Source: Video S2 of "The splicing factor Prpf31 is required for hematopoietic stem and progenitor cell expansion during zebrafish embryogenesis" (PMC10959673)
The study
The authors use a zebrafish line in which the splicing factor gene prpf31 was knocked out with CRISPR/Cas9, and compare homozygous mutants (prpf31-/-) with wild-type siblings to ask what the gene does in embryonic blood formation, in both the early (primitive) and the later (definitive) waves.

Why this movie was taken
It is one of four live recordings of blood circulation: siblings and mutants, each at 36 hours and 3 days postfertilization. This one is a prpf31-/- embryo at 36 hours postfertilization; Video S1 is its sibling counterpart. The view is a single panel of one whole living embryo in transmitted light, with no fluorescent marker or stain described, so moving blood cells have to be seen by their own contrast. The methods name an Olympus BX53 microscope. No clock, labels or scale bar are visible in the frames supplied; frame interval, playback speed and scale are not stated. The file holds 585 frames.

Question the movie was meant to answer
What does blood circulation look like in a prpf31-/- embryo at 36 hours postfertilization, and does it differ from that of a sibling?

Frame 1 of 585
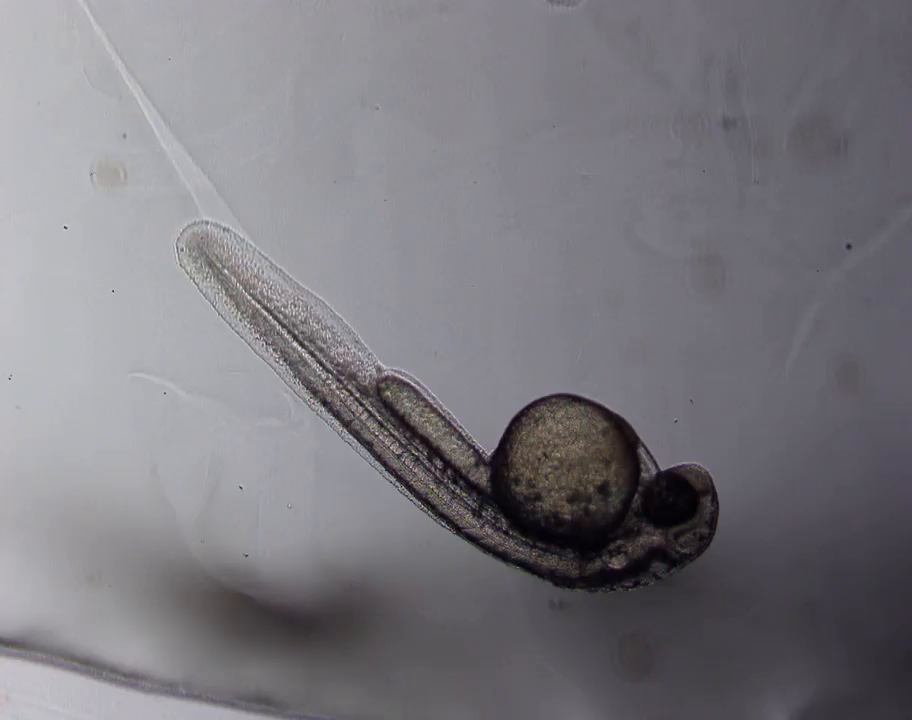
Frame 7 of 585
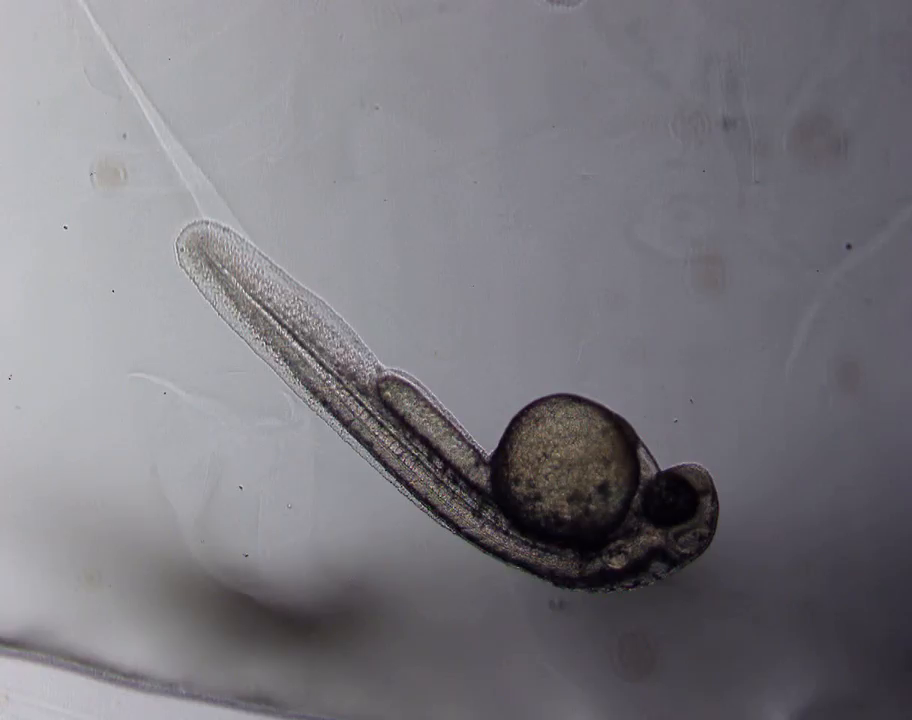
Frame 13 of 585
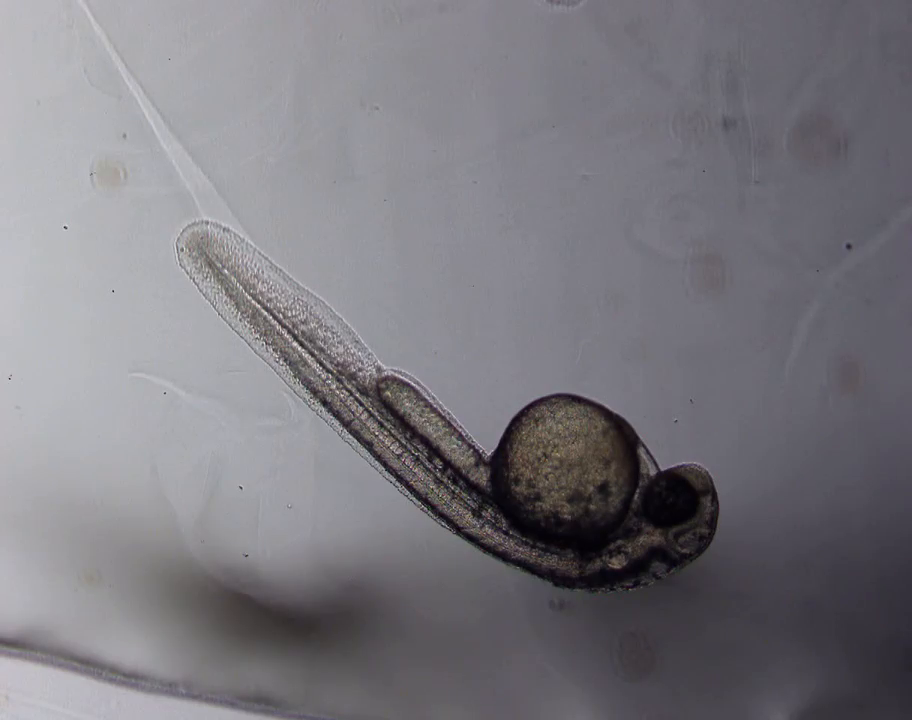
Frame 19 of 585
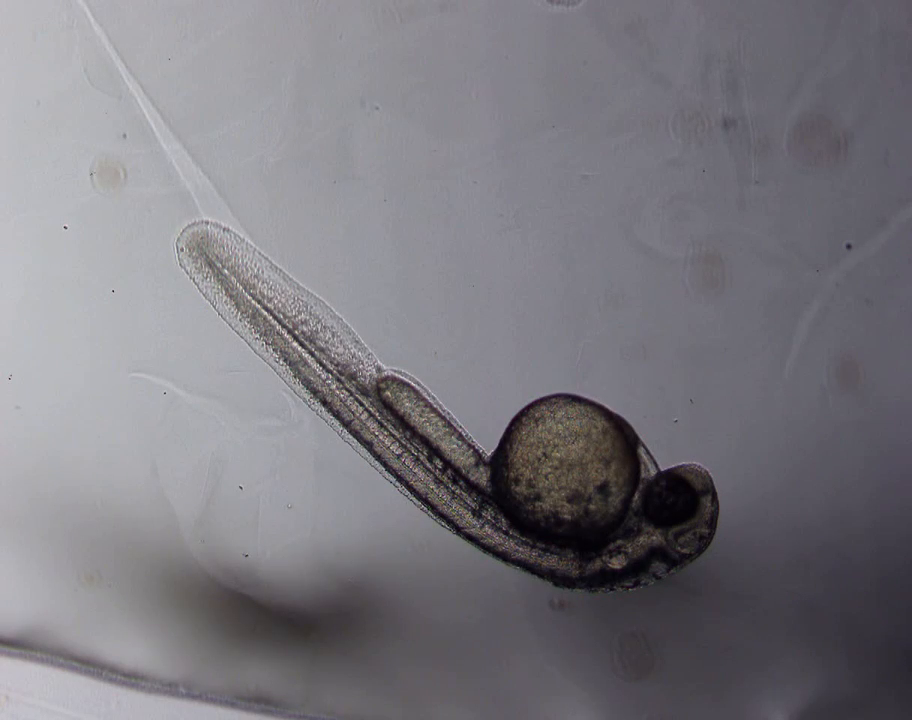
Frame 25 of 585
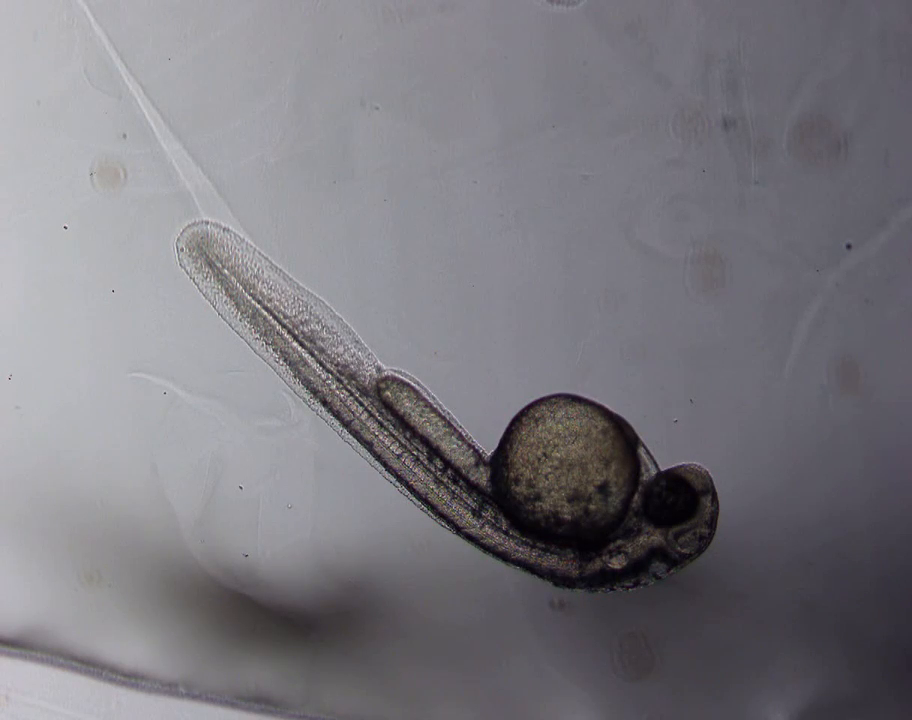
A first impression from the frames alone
The 36-hour mutant and 36-hour sibling recordings appear to show the same embryo. The earlier notes found that Video S1, labelled sibling, matches this embryo in pose, yolk pigment, tissue texture and vessel pattern, with nearly the same beat spacing. Two siblings should not share the same arrangement of pigment cells and channels. If the match holds, at least one label is wrong, and the apparently normal early circulation in prpf31-/- would have no independent control. The sibling movie is not among the frames here, so I rely on the notes for the match. This movie does show stable landmarks that allow a strict test. The frames cannot show how the overlap arose, and a simple file mix-up is possible.

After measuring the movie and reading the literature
One fish embryo filmed twice under two labels
The two published 36-hour films, one labelled mutant and one labelled normal sibling, show the same individual embryo in the same dish at two different moments, so this pair cannot show that the mutant's early blood flow is normal.

One test could not be run: there is no other 36-hour embryo to compare, so the different-embryo controls are the two 3-day films. Cause, and which label is wrong, are untested.

The films were meant to ask whether blood circulates normally at 36 hours without prpf31. The paper answers that circulation is "identical" to siblings, citing Videos S1 and S2. In this one pair (1 of 1), they look identical because they show the same embryo.

One shift of about 7 by 21 pixels lays S1 over S2, and 384 of 401 image tiles then match. The same search finds the embryo in S1 at 0.85-0.93 and gives at most 0.37 in the 3-day films. Individual markers agree: 18 of 23 yolk pigment spots have a partner within 2 pixels, against 6% by chance, and 5 of 5 blurred dish blobs move with the embryo. The network traced by moving blood cells has the same loops (correlation 0.935). Siblings could share posture, but not pigment, vessel loops and debris together.

Some measurements are imperfect. Eleven of 29 S1 spots and 5 of 23 S2 spots lack a close partner, the yolk matches less well (0.86) than it does within one film (0.993), and 17 tiles fail. All 17 lie where an edge, probably of the liquid, sits 10-13 pixels apart in the two films.

That edge also separates the takes in time. It creeps the same way by about 2 pixels within each film, which suggests that S1 was filmed first (inference). Blood-cell patterns never coincide between films (0.033), whereas a slightly misaligned copy of S2 is recognised at 0.688. So these are different moments, not one file twice.

Because wild-type siblings are defined as prpf31+/+, at least one label is wrong. Mutants of this line show no obvious defect until 48 hours, so appearance cannot say which. A file slip is the simplest cause; a publisher mix-up is not excluded.

The consequence is limited. The 36-hour live comparison has no independent control, and the matching heartbeats (24.4 and 24.6 frames) say nothing about genotype. Marker staining, erythrocyte staining and cell counts in other embryos are untouched.

Text and legends do not mention the overlap, and I found no correction. The nearest case opened is a corrected duplicate video in a mouse paper. Original files and genotyping records would settle the labels.

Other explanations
1. Two similar siblings mounted alike. For: mutants of this line show no obvious defect until 48 hpf (PMC7913766), and no same-age control could be run. Against: pigment, plexus loops and 5 of 5 dish blobs coincide. Likelihood about 0.01.
2. Two embryos placed in turn in one dish. For: would explain shared debris and optics. Against: does not explain shared pigment, plexus loops or tail fibre. Likelihood below 0.01.
3. The same clip re-cut or re-cropped. For: illumination fits the shifted scene slightly better. Against: no shared cell patterns at any constant offset, and a moved edge. Overlapping footage: below 0.02. Two separate segments of one long recording, with a pan or crop between, remain possible and would not change the label problem.
4. The same file opened twice here. Against: 541 and 585 frames with different framing and cell patterns. Not tenable.
5. Publisher or repository mix-up instead of author error. Cannot be tested here.

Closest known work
- PMC9341042 (opened), the nearest: a correction saying supplementary video 9 was mistakenly duplicated as video 10 in a mouse study. Same: one supplementary video stood in for its control/treatment partner. Differs: another paper, described as file duplication, and corrected; here there are two takes and no correction found.
- PMC4941872 (opened): survey of 20,621 papers, 3.8% with inappropriate duplications. Category II is shifted overlapping views of one specimen shown as different conditions. Same kind; still images, not movies.
- PMC10959673 (source, passages read): states identical circulation from S1 and S2, not that they share an embryo.
- PMC7913766 (opened): same line, no obvious defect until 48 hpf. Does not discuss these movies.
- PMC12959878 (search hit only, not opened): zebrafish paper correction for duplicated images.
Left as new: only that this pair, S1 and S2, shows one animal.

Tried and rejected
- First rotation search gave values above 1, a flat-padding artefact; redone with edge padding and noise. A larger version returned no output and is not used.
- The first time-lock test lacked a positive control and used an integer shift about 1 px off in the tail; replaced by a check, same conclusion.
- Frame-difference traces of S1 and S2 correlate at 0.9986. Both alternate near-duplicate frames, so I read this as a compression signature, not a copied clip; not tested further.
- The illumination fit cannot separate stage movement from cropping.
- The interval between takes was not converted to minutes: frame rate is unknown.
- The true genotype was not guessed from appearance.
- Searches for a correction of this paper found none.

